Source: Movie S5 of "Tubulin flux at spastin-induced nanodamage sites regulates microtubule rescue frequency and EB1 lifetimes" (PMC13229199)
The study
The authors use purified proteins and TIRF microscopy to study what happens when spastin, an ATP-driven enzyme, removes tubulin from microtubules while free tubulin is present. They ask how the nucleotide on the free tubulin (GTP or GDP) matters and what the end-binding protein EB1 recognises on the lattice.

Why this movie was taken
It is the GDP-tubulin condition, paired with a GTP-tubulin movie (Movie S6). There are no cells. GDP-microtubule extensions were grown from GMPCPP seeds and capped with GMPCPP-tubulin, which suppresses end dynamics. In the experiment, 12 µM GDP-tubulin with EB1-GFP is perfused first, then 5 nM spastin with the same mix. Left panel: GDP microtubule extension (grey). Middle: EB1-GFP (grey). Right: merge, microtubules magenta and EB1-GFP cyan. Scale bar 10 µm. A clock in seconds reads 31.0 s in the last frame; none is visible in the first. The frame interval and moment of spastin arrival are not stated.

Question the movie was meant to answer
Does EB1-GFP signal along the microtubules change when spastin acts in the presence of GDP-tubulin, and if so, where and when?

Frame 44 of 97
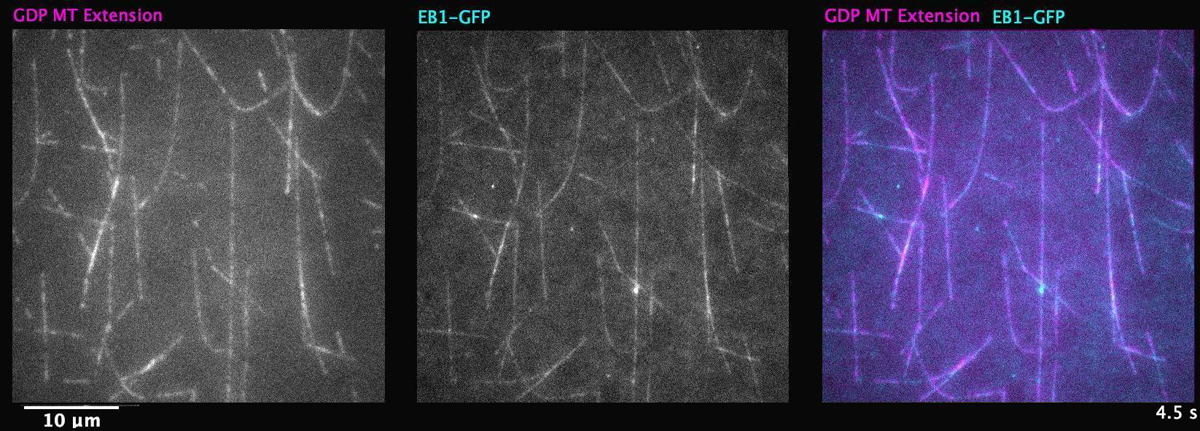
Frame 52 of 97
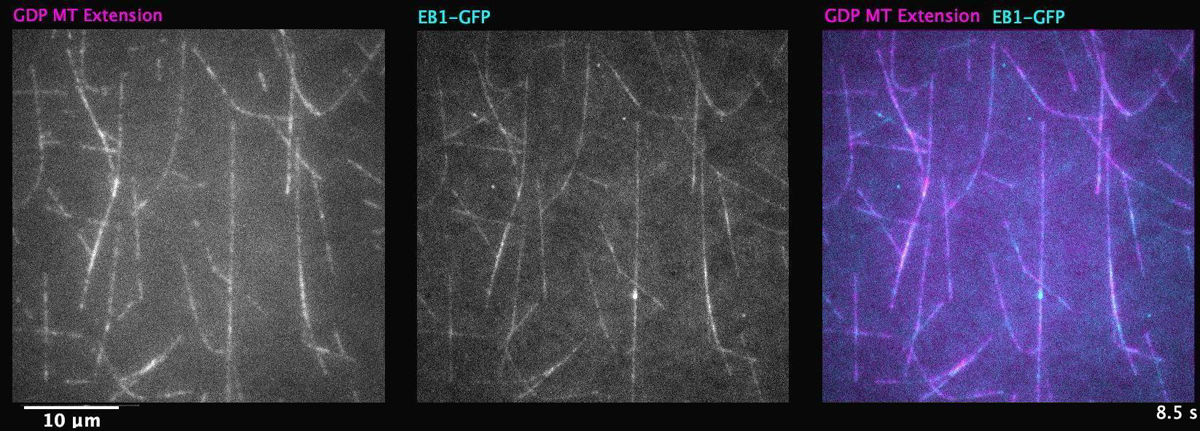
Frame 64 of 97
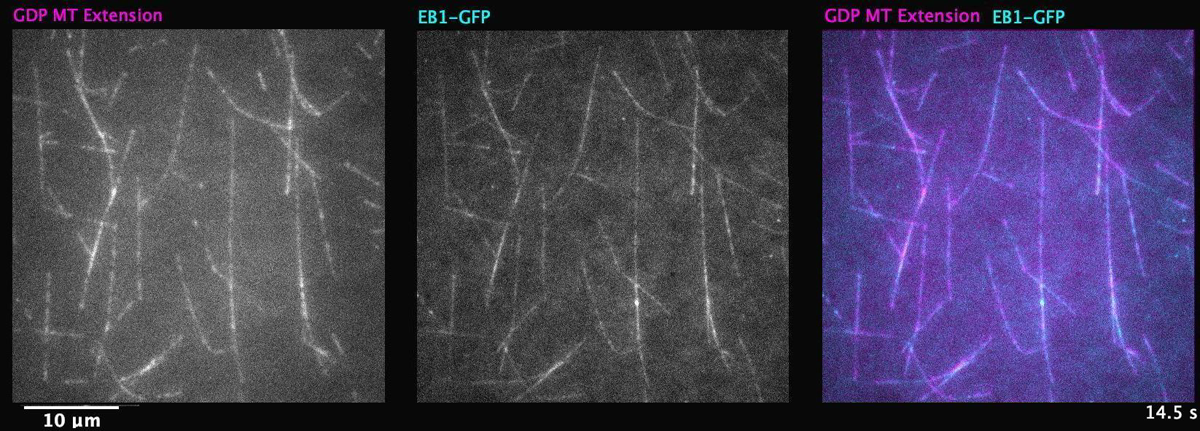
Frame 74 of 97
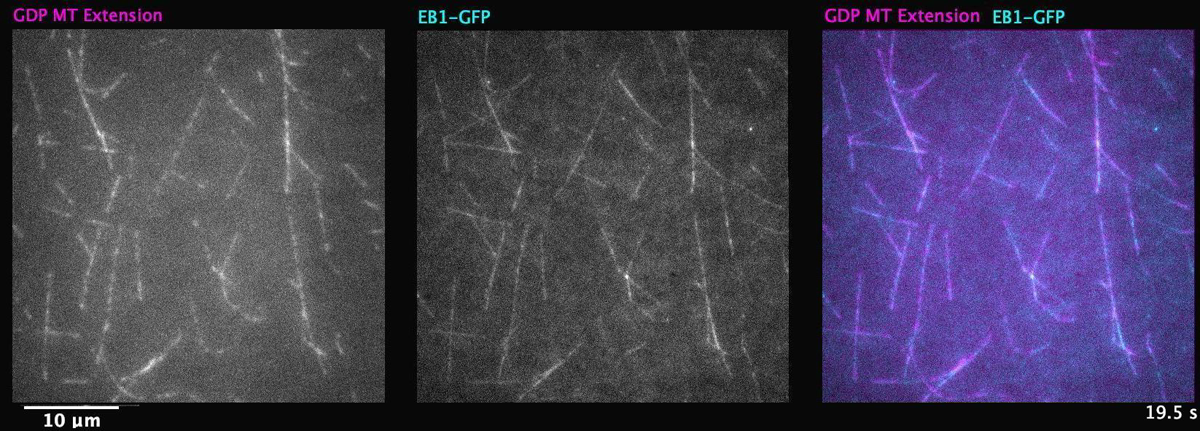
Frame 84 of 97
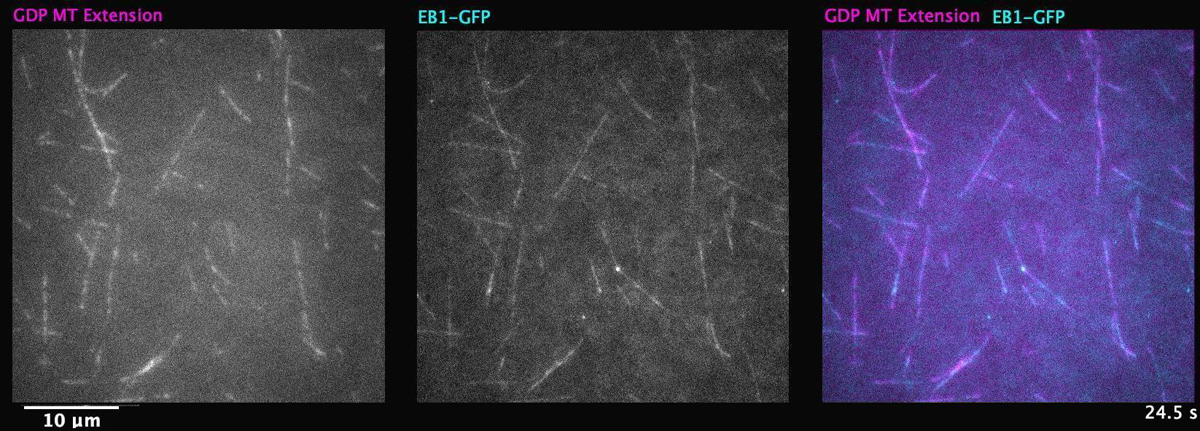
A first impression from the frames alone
The straight central shaft bends at two sites shortly before it parts near both. In the frames, the shaft is straight at 15.0 s, bowed at about two places at 16.5 s and clearly wavy at 17.5 s. It is parted near the lower bend by 18.0-19.0 s, and the remaining upper piece is sharply kinked near the upper bend, where it separates by 19.5 s. Intact microtubules are known to resist bending on the micrometre scale. Inference: spastin had already softened these two sites, so bending reports sub-visible damage about 1-2 s before fluorescence shows a gap. EB1 forms no lasting patch at either site. This would give a mechanical readout of damage in a condition where EB1 stays silent. Flow or release from the glass could also bend the shaft.

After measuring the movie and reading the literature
Microtubule buckles at sites where it then breaks
One long microtubule under attack by the severing enzyme spastin slid along its length, buckled at two places and parted close to both within 2-4 seconds, but other microtubules broke without a visible bend or stayed sharply bent without breaking, and there is no enzyme-free control, so the bending cannot be read as an early sign of hidden damage.

Two limits come first. No enzyme-free control under the same flow was available, and I did not test bends against breaks over all filaments. The evidence is two traced filaments, both chosen because they bent.

In those, 3 of 3 bend sites later parted at or near the bend. The central shaft of S5 stayed straight for 15 s, then bowed in opposite directions at two places. By 17.5 s its angle changes were about 20 and 15 degrees. The lower gap opened at 17.5-18.0 s and the upper at 18.5-19.5 s, each near the curvature peak. EB1 formed no lasting patch at either.

The stills hid an earlier event. Speckles along the shaft began sliding upward together at about 13.5 s, and had moved 0.4 um before the bow exceeded its earlier range. Compression can buckle a rod that has no soft spot, and a uniform rod is most stressed at its bends. What pushed is untested: block matching found no uniform upward motion.

Several results oppose bending as an early damage signal. Both sites were dim before spastin; the lower one dipped before the bend, and other stretches vary as much. The right long shaft in S5 parted without a visible prior bend, and two S3 shafts did so at coarse sampling. Two of two measurable pre-bent loops, radius 1.5-3.5 um and more sharply bent than the shaft before parting, lasted 17 and 22.5 s, the latter fading. In S6, with GTP-tubulin, a cusp lasted about 19 s before parting; it moved in the image, and its fluorescence showed no lasting loss.

In favour, the shaft's curvature before parting, 0.1-0.2 per um and up to 0.5 at the last kink, is far below the 1.5-1.7 per um reported for mechanical breakage in other preparations. A weakened lattice is a fair inference, not an observation. The nearest opened paper, on kinesin buckling, finds breaks at bends but no kinked intermediates. What is left as new is small: low-curvature kinks during spastin action in two filaments.

The source paper's Fig. 1E-F, which shows this experiment, and the passages and SI text searched do not treat bending; Figs 2-5 and supplementary figure images were not opened. I rate compression as the source of this shaft's bending at 75%, and local softening as selecting its sites at 30%.

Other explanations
(1) Local softening by sub-visible damage, reported by bending (30% as contributor). For: 3 of 3 traced sites in 2 of 2 traced filaments parted at or within about 1-2 um of the bend, all chosen after the fact. S6 cusp of 18-28 deg from frame 63 to 94 (first reached at frame 56) parted near y 315 at frames 95-96. Against: bends are also stress maxima in a uniform rod; the S6 cusp moved in the image from y 296 to 313 and was not shown to stay on one point of the lattice; its signal was mostly 0.8-1.3 of the shaft mean from frame 66, so no lasting thinning was seen there; the S5 right long shaft parted near its upper part by frames 70-72 with no visible prior bend (by eye); 2 of 2 S3 shafts likewise at coarse sampling. (2) Bend leads fluorescence loss: not shown. Sites were dim before spastin (0.81 upper, 0.65 lower). Upper 0.74 +-0.11 in frames 40-59, then 0.54-0.57 at 15.0-16.0 s; lower 0.72 +-0.16, then 0.42-0.57 at 13.5-14.5 s (before the bend), 0.63-0.68 at 15.0-16.0 s, 0.30 at 17.5 s. Other windows change up to +-0.24. (3) Bending causes or speeds breaking (25%). Against: 2 of 2 measurable pre-bent loops lasted: lower-left U, radius 1.5-2.2 um, to 22.5 s (faint by then, contrast 29 to 9); right upper U, 2.5-3.5 um, to 17 s, lost by about 18-20 s. (4) Drift or focus: rejected for this interval; median block shift zero.

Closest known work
Nearest, opened at passages: PMC13159159, kinesin-driven buckling of GDP microtubules. Same: buckling, and breaks at high curvature (1.7 per um). Differs: no severing enzyme; it reports no kinked intermediates that would indicate gradual local softening. PMC9719553 (opened at passages): break rate rises exponentially with curvature without severing enzymes. PMC6618852 (opened at passages): katanin; no bend-before-sever result in the hits, only cited actin-cofilin flexibility work. PMC6053307 (abstract only): bending softens microtubules by flattening. Three recalled papers could not be opened. Left as new: only kinks at low curvature in spastin, 2 filaments, cause unknown; absence from print is not established.

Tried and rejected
Rejected: a fixed 1-2 s warning (S5 2-4 s, S6 about 19 s, loops 17-22.5 s). Not supported: uniform upward backflow; bend before fluorescence loss. Not run: per-filament curvature against break position by chance, hinge stiffness, EB1 at the S6 cusp, material tracking of the S6 cusp, frame-by-frame S1/S3; no call is left for these. Measurement limits: circle fit of the top U failed (rms 6-10 px, not used); right U fits after its break are meaningless; lower-site curvature has a tracing bias (radius about 18 um in straight frames), so bow and angle set the onset; S6 times assume 2 Hz from frame 36, with trace faults at frames 36-38 and low signal at 61-64 and 81-83.

